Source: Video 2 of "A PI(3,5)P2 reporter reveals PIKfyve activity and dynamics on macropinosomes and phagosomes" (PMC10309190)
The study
The authors work with the amoeba Dictyostelium discoideum and with mammalian cell lines. They test the Dictyostelium protein SnxA, fused to GFP, as a live-cell probe for PI(3,5)P2, a signalling lipid made from PI(3)P by the kinase PIKfyve, and use it to study how compartments mature after cells take up particles or fluid.

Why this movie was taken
It follows the probe while living Dictyostelium cells engulf yeast. Left panel: wild-type cells. Right panel: PIKfyve knockout cells (ΔPIKfyve). White is SnxA-GFP; red is yeast labelled with pHrodo, a dye the authors use as a proxy for the pH around the yeast (brighter when more acidic). Confocal images (spinning disc, according to the caption) were taken every 5 s. The printed clock, in the left panel, runs from -10 s to 375 s; zero is presumably engulfment. Scale bar 2 µm.

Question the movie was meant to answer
Where is the SnxA-GFP signal in the cell before, during and after a yeast is taken up, does it change over time, and does it differ between cells with and without PIKfyve?

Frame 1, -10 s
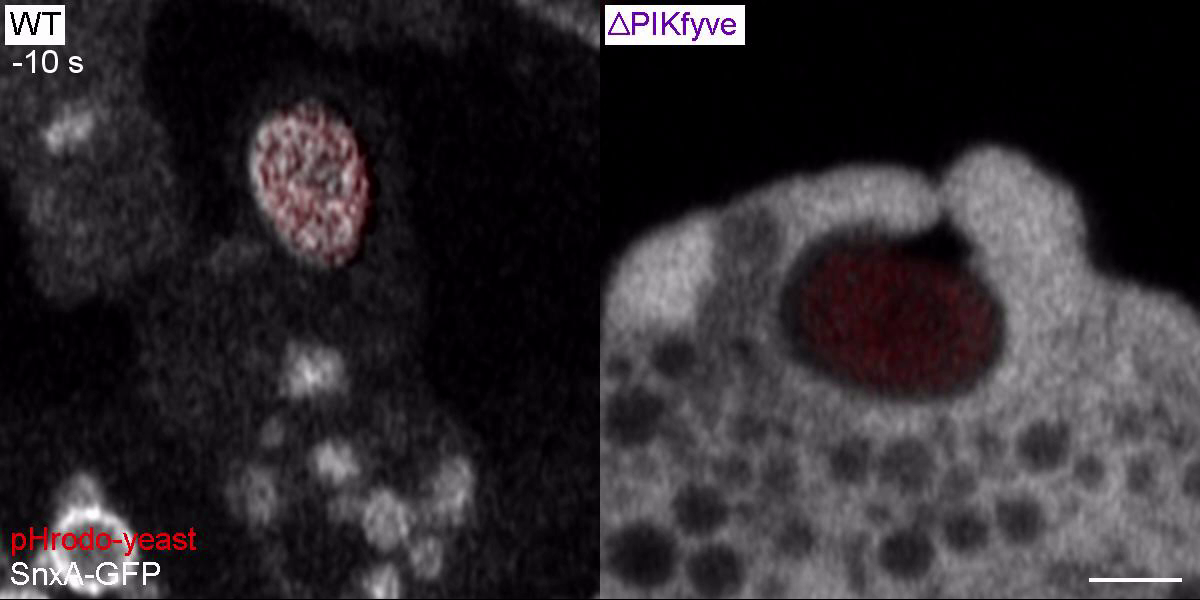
Dictyostelium is a professional phagocyte: actin pushes a cup of plasma membrane around a yeast, the lips fuse, and the sealed phagosome is then acidified by proton pumps and supplied with digestive enzymes. During this maturation the phagosome's lipids change. In earlier work, PI(3)P appears soon after closure and PIKfyve phosphorylates it to PI(3,5)P2 (PMC6382210), which helps direct later fusion and digestion. If SnxA-GFP binds PI(3,5)P2, it should leave the cytosol for a phagosome only when PIKfyve has made the lipid there, and never in the knockout.

Both cells are now at the uptake stage. The knockout's two lips arch over the yeast and almost meet, leaving a narrow opening to the medium. The wild-type cell has pushed out a narrow column of faint cytoplasm that already surrounds its yeast in this plane, thinly at the outer end, so any remaining opening must lie out of plane. Neither yeast has a distinct SnxA-GFP rim; the grainy signal across the wild-type yeast is probably autofluorescence or bleed-through.

Elsewhere the cells already differ. The wild-type cell concentrates SnxA-GFP on vesicles deeper inside, probably endosomes carrying PI(3,5)P2, leaving little in the cytosol. The knockout keeps the probe spread through its cytosol, and its many vacuoles are dark and unrimmed, as expected if they lack the lipid.

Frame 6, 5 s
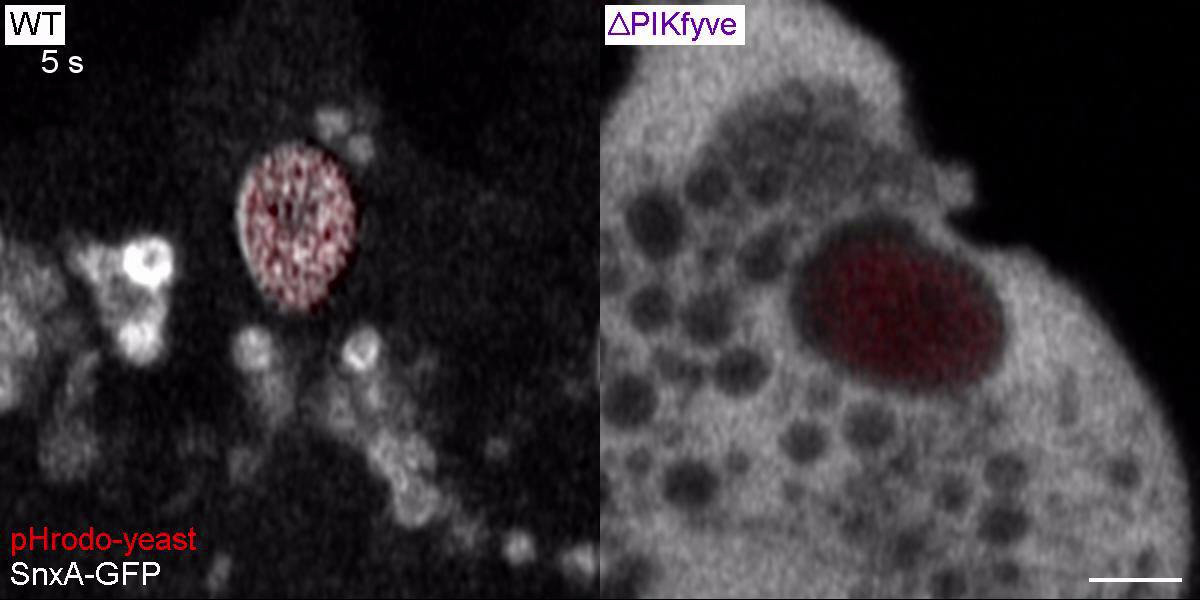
The knockout completes engulfment without PIKfyve. Its lips parted again before continuous cytoplasm covered the yeast by clock 0, leaving a surface notch and small knob at the presumed seam. Cup closure relies mainly on actin and plasma-membrane signalling, so PIKfyve's contribution probably comes later. The new phagosome has no SnxA-GFP rim, and the probe stays cytosolic.

In the wild-type cell, the yeast moves inward as SnxA-GFP vesicles come near it: a dim pair at its outer end and brighter ones on its inner side. These rings place the probe on the vesicles' limiting membranes. They are probably older macropinosomes that already carry PI(3,5)P2, perhaps gathering to dock, though cell flow and focus shifts could also bring them close. No fusion is visible. A strongly ringed cluster alongside lies in fainter cytoplasm beyond the column that holds the yeast, so it probably belongs to a neighbouring cell and is not available to this phagosome.

The yeast still lacks a convincing SnxA-GFP rim, so little PI(3,5)P2 has accumulated this early, and pHrodo shows no clear acidification in either cell.

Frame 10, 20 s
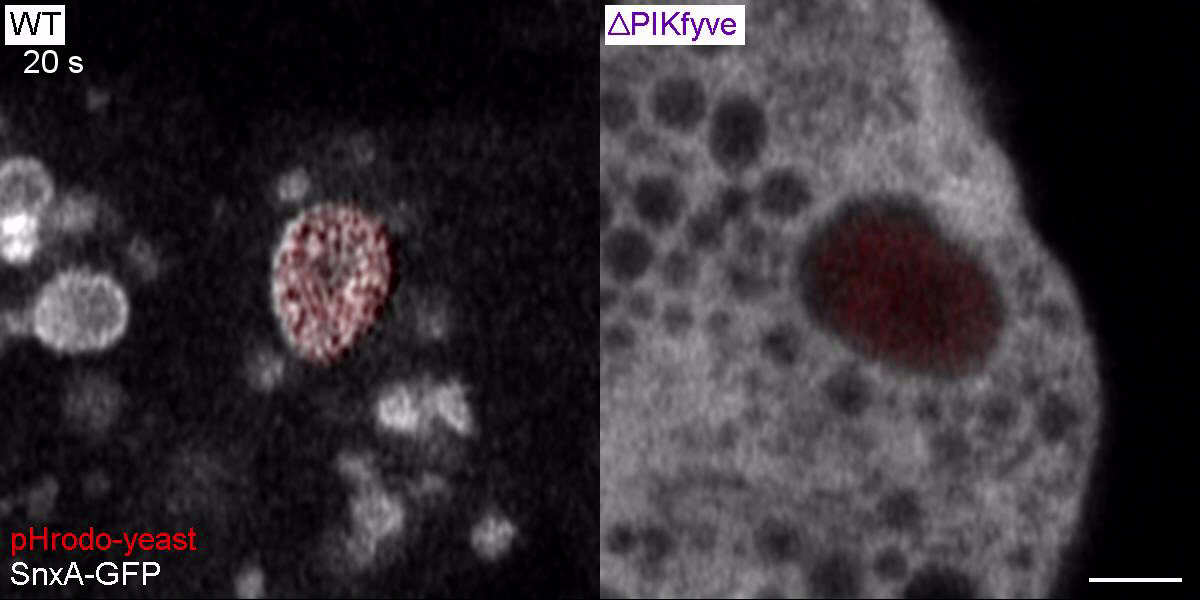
The wild-type phagosome is still too young to attract SnxA-GFP 20 s after uptake, although probe-positive endosomes are close by. Its yeast moves slightly further inward with no new rim; the faint bright edge on one side was already there at 5 s. Smaller, dimmer vesicles stay beside both ends of the yeast and are the best candidates for later delivery. The brightest cluster rearranges farther from the yeast, where a ringed vesicle about 2 µm wide is now in view; a notch in the margin separates that region from the yeast, so these compartments probably belong to the neighbouring cell. The large vesicle could come from fusion or from focus, since vesicles cannot be tracked reliably at 5 s intervals.

The wild-type pHrodo signal is about 15% above its starting level by 20 s, which may be the first sign of proton pumping. The knockout's has not changed.

The knockout tidies its surface after closure: the notch and knob disappear, the edge retracts, and vacuoles occupy the formerly clear cytoplasm beyond the yeast. Probably the cup's actin is disassembling, letting organelles in. SnxA-GFP stays cytosolic.

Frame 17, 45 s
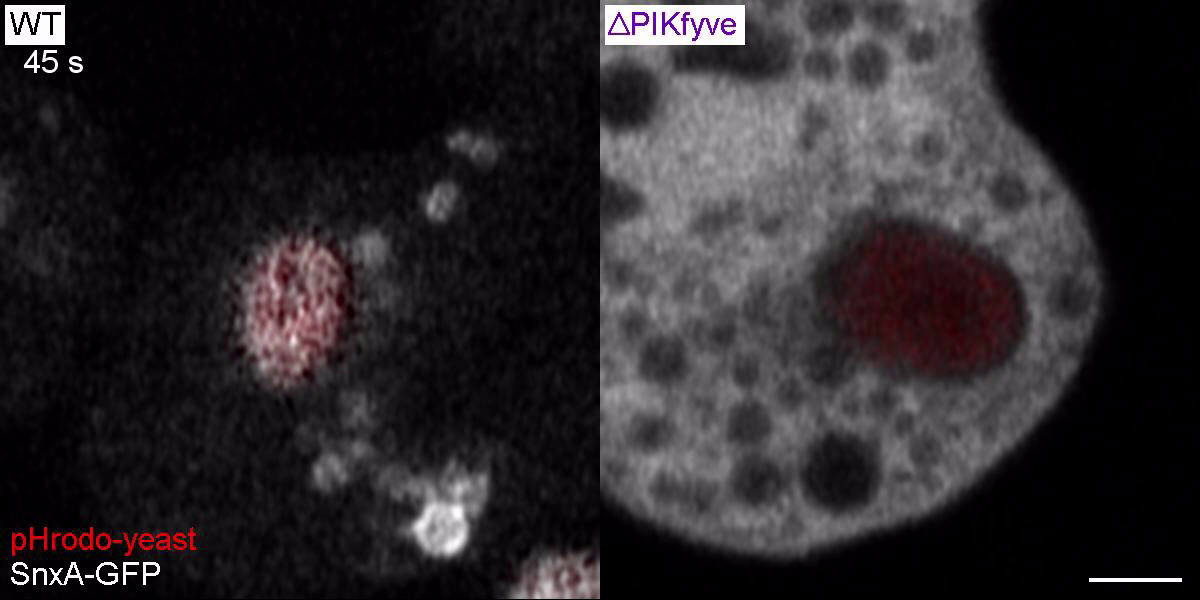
The wild-type phagosome still has not recruited SnxA-GFP by 45 s. The faint bright edge noted earlier does not build into a rim, so little PI(3,5)P2 has probably accumulated. Meanwhile, probe-positive endosomes keep changing places around the yeast. Small ones appear at both ends, and one lies against the inner end at 40 s but is no longer there 5 s later. Such contacts look like passing encounters, or endosomes leaving focus, with no visible docking or delivery. A small, intensely labelled vesicle stays in a cluster away from the phagosome. A second yeast now partly in view has the same grain, consistent with that signal coming from yeast rather than membrane probe.

The wild-type pHrodo signal holds its small gain, about 15-20% above the start even though the yeast is slightly out of focus at 40-45 s, so acidification has probably begun gently.

The knockout remains motile: its margin rounds up around the phagosome while its vacuoles flow past. A large, irregular dark compartment changes shape, possibly contractile vacuole. SnxA-GFP remains cytosolic, and its pHrodo shows no clear rise yet.

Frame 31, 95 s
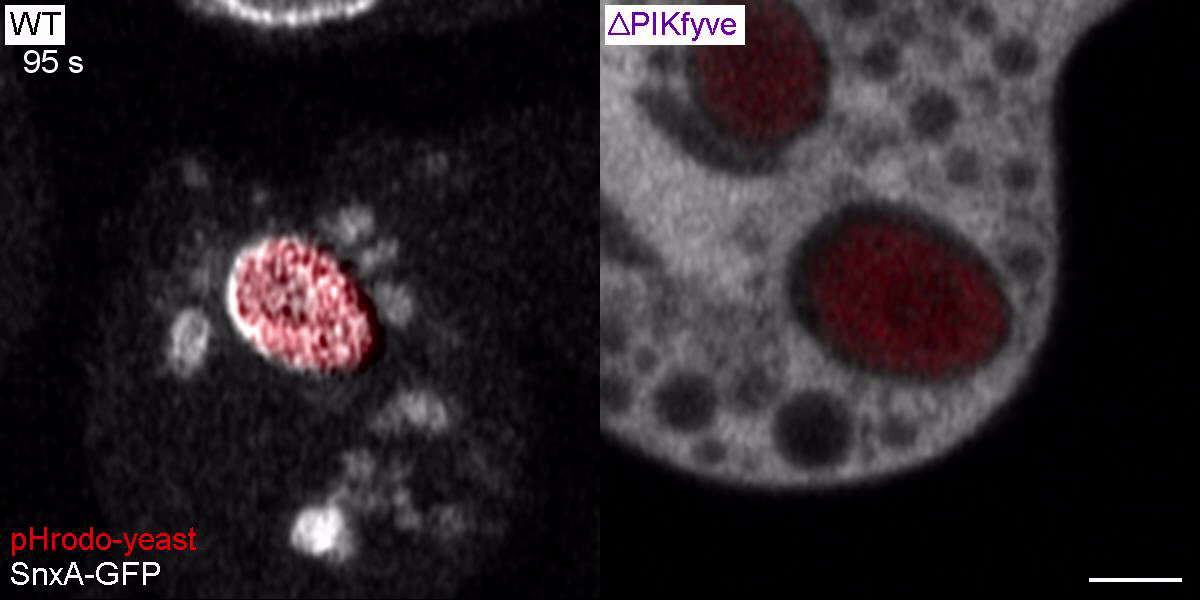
The wild-type phagosome moves into its next stage: after the faint early gain, pHrodo climbs steadily from about 50 s and reaches roughly 2.5 times its starting level by 95 s, consistent with proton pumps acidifying the lumen. Refocusing exaggerates the step at 50 s, but not the steady rise after it. SnxA-GFP endosomes now keep company with the phagosome. From 60 s onward, some sit along one flank in every view, so my "passing encounters" reading was too strong; individual vesicles cannot be followed, and no fusion is resolved.

The phagosome's faint edge becomes thicker and brighter on one side by 95 s. This may be the first PI(3,5)P2 on its membrane, but the opposite edge stays dark, so a small offset between channels could mimic it. A brightly rimmed compartment, probably in a neighbouring cell, shows what strong recruitment looks like.

The knockout's phagosome turns within the cytoplasm, and a second yeast-containing compartment enters view. Neither recruits SnxA-GFP. The first acidifies too, but more slowly: its pHrodo is about 1.6 times its starting level by 95 s. Some acidification therefore does not need PIKfyve, as earlier work found (PMC6382210).

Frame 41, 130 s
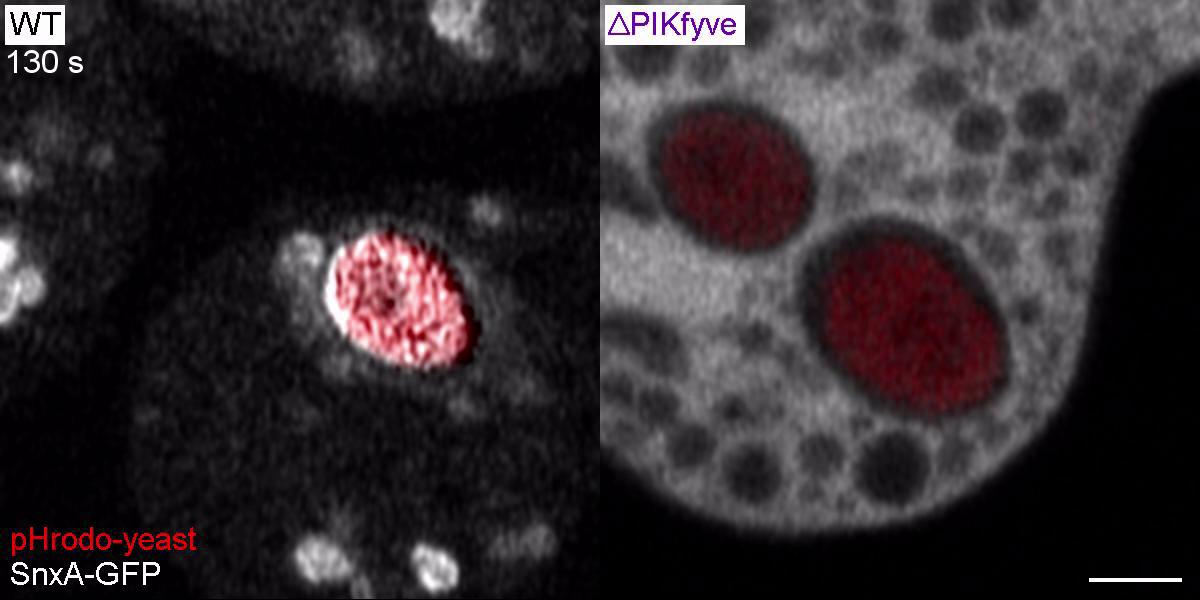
The wild-type cell brings probe-positive endosomes right up against its phagosome, but the phagosome membrane still has no convincing SnxA-GFP coat of its own. Several small endosomes gather along one flank by 115 s and press against it at 120 s. By 130 s a ringed vesicle touches one end and only haze remains along that flank. This looks more like tethering than earlier contacts, and docking could precede fusion, but the vesicle's ring stays distinct and no transfer is resolved. In other Dictyostelium cells, such vesicles also cluster several seconds before a phagosome gains the probe (PMC13143211). A very faint halo around the yeast could be early recruitment or out-of-focus vesicles.

The one-sided bright edge I suggested might be early PI(3,5)P2 now looks more like channel offset, because it faces the same way as the yeast turns. pHrodo dips during a focus loss at 100-110 s, then resumes its climb to about three times its starting level, so acidification continues.

The knockout's two phagosomes drift together without merging. Both remain unrimmed amid cytosolic SnxA-GFP, while the larger one's pHrodo reaches about 1.8 times its starting level, still rising slowly.

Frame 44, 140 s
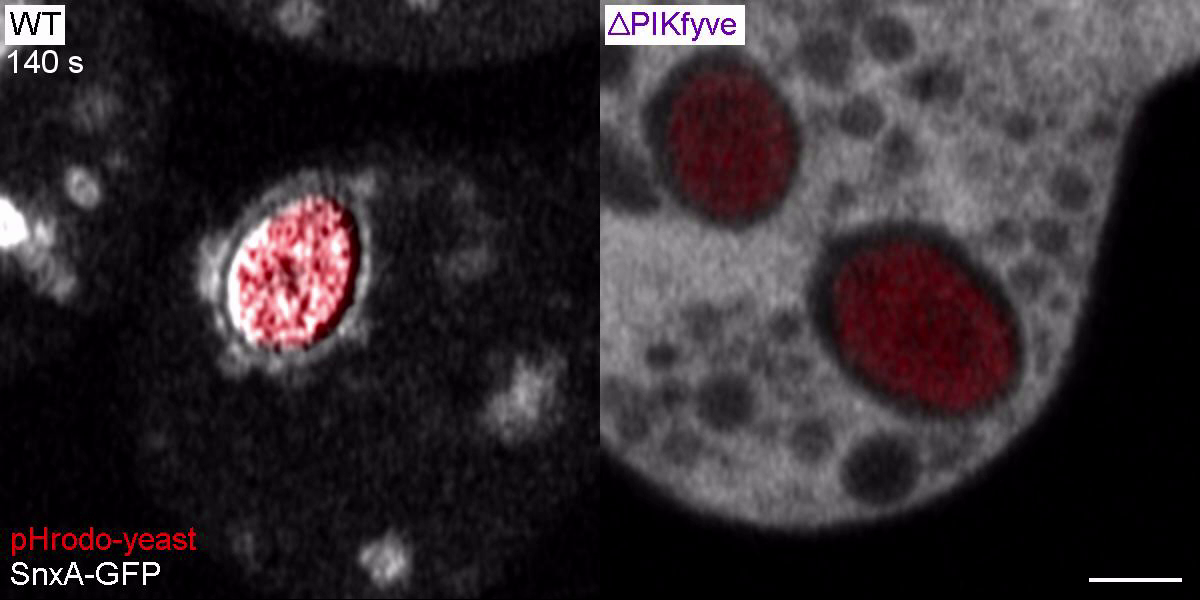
The wild-type phagosome now recruits SnxA-GFP to its own membrane. The diffuse halo around the yeast at 130-135 s becomes, by 140 s, a thin and nearly complete rim, separated from the yeast by a narrow dark gap. Because it also follows the side opposite the yeast's bright edge, channel offset cannot explain it. The halo was therefore probably early recruitment, although sharper focus may exaggerate the final step. The likely meaning is that PI(3,5)P2 has reached a level the probe can detect, well after pHrodo began to rise.

Endosomes touch the phagosome at several points at 135 s and remain as small bumps along the rim at 140 s. PIKfyve could be making the lipid on the phagosome from PI(3)P, or fusing endosomes could be bringing it; the nearly even, dim rim fits local synthesis, but no fusion is resolved to settle this. In other cells PIKfyve sits on the phagosome from about 30 to 120 s, and both routes are thought to contribute (PMC13143211).

The knockout's phagosomes turn and shift but stay unrimmed amid cytosolic probe, supporting PIKfyve dependence of the coat. Their pHrodo keeps creeping up, to about twice the starting level in the larger one.

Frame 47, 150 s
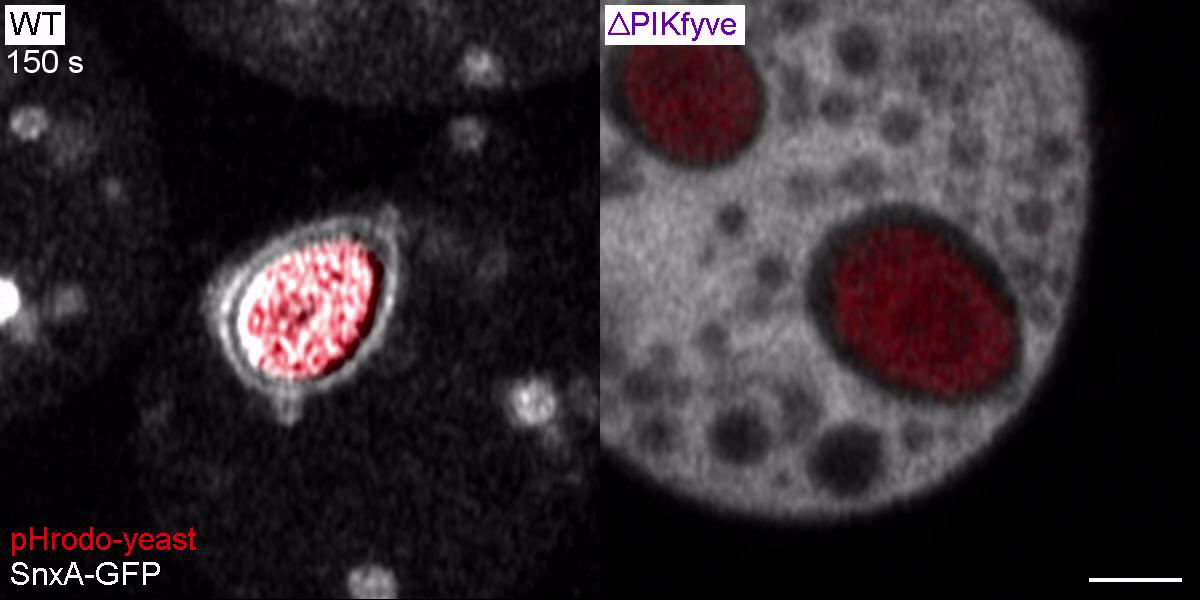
The wild-type phagosome keeps and consolidates its SnxA-GFP coat, so the recruitment seen at 140 s was not a momentary focus effect. By 150 s the rim is smoother, about a third brighter and continuous around the turning yeast, as expected if PI(3,5)P2 is still accumulating and spreading within the membrane, though sharper focus may add to this.

An endosome is probably also docking. At 145 s a probe-positive compartment lies flattened against one flank, with a distinct outer edge; 5 s later only a brighter, slightly thickened stretch of rim remains there. Fusion could do this, adding membrane and lipid, but so could further flattening or movement out of focus. Small bumps persist at both ends. Vesicle delivery may therefore supplement local PIKfyve synthesis, and the even rim does not exclude it. pHrodo is still rising, but more slowly, to nearly four times its starting level.

In the knockout, the two phagosomes separate slightly as the cell margin rounds. Both remain unrimmed, with SnxA-GFP still cytosolic and pHrodo continuing its slow rise.

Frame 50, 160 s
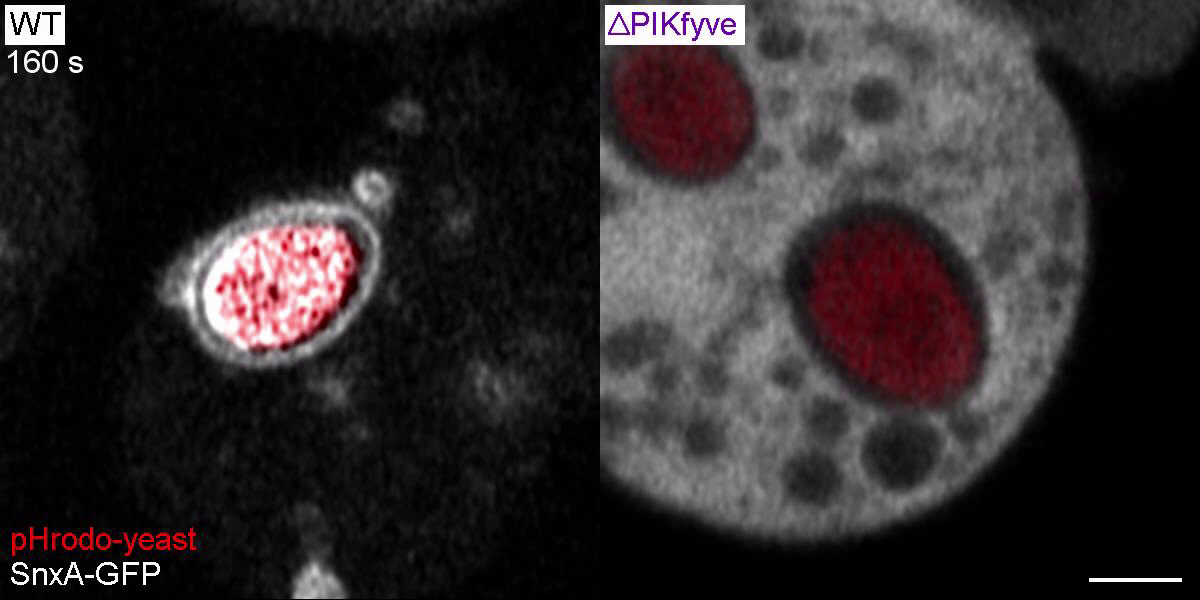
The wild-type phagosome keeps its SnxA-GFP coat while endosomes go on docking around it. The rim looks grainier at 155 s, then smooth and continuous again at 160 s. That dip is probably focus, so PI(3,5)P2 has been maintained over these 10 s, with at most a small further gain.

A probe-positive vesicle a little under 1 µm wide now sits against one end of the phagosome, where only a faint bump was visible before. It may have just arrived, or the bump may have come into focus. Its ring is complete and its centre dark, so the two compartments look tethered rather than fused. At the opposite end, a bright, tapered patch persists on the rim, possibly another docked endosome. Both membranes carry the probe, which would suit PI(3,5)P2 helping to prepare them for fusion, though the movie does not test this.

In the knockout, a large vacuole comes close against the phagosome, so proximity alone does not require PIKfyve. In other work, however, macropinosomes neither clustered around nor fused with phagosomes without it (PMC13143211). Neither phagosome gains a rim, and the larger one's pHrodo is now a little over twice its starting level.

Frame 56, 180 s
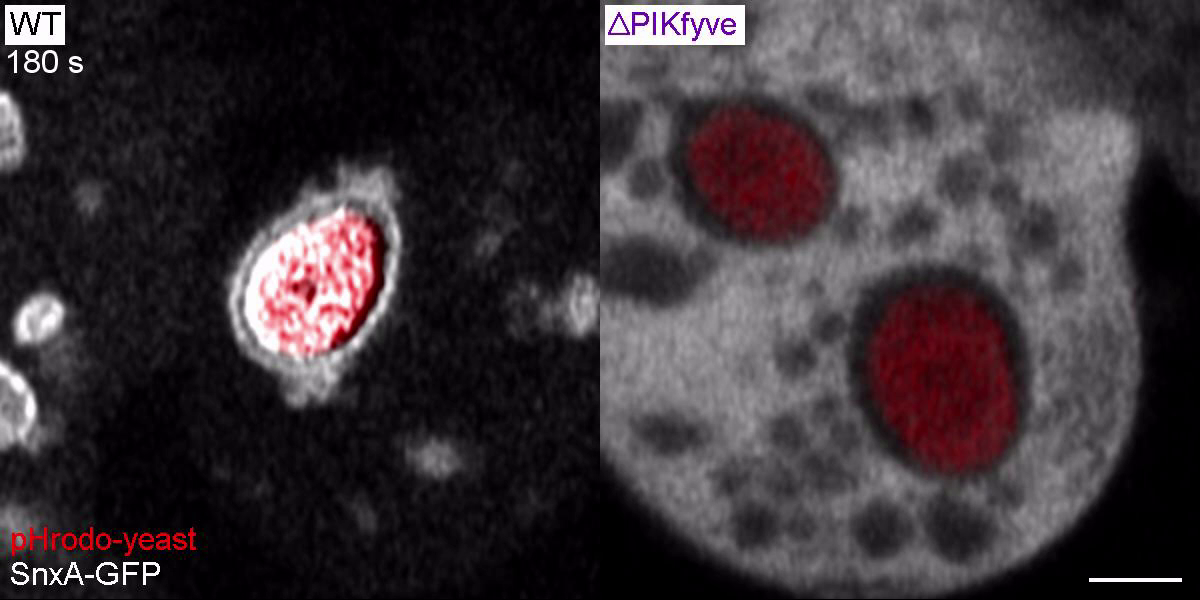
The wild-type phagosome becomes a gathering point for endosomes while its SnxA-GFP coat grows stronger. The ringed vesicle at one end moves tightly against the flank by 165 s, with a second beside it. By 170 s a broad bump and a beaded projection occupy that end, and by 180 s irregular, probe-positive clusters cap both ends. The opposite cluster grows from a bright patch at 165 s, so docking exceeds release, at least in this plane. The projection is probably a row of vesicles, though a tubule carrying membrane away is possible.

The rim stays continuous beneath the clusters and brightens by about 15% over these 20 s, without phagosome enlargement. Continued synthesis would do this, and so would small vesicles merging unnoticed, although no fusion is resolved. PI(3,5)P2 on both membranes may favour this clustering, which needs PIKfyve in other experiments (PMC13143211). pHrodo rises only slightly more.

In the knockout, vacuoles surround both phagosomes, but the one near the first by 160 s has separated. SnxA-GFP stays cytosolic with no rims, and pHrodo continues its slow rise.

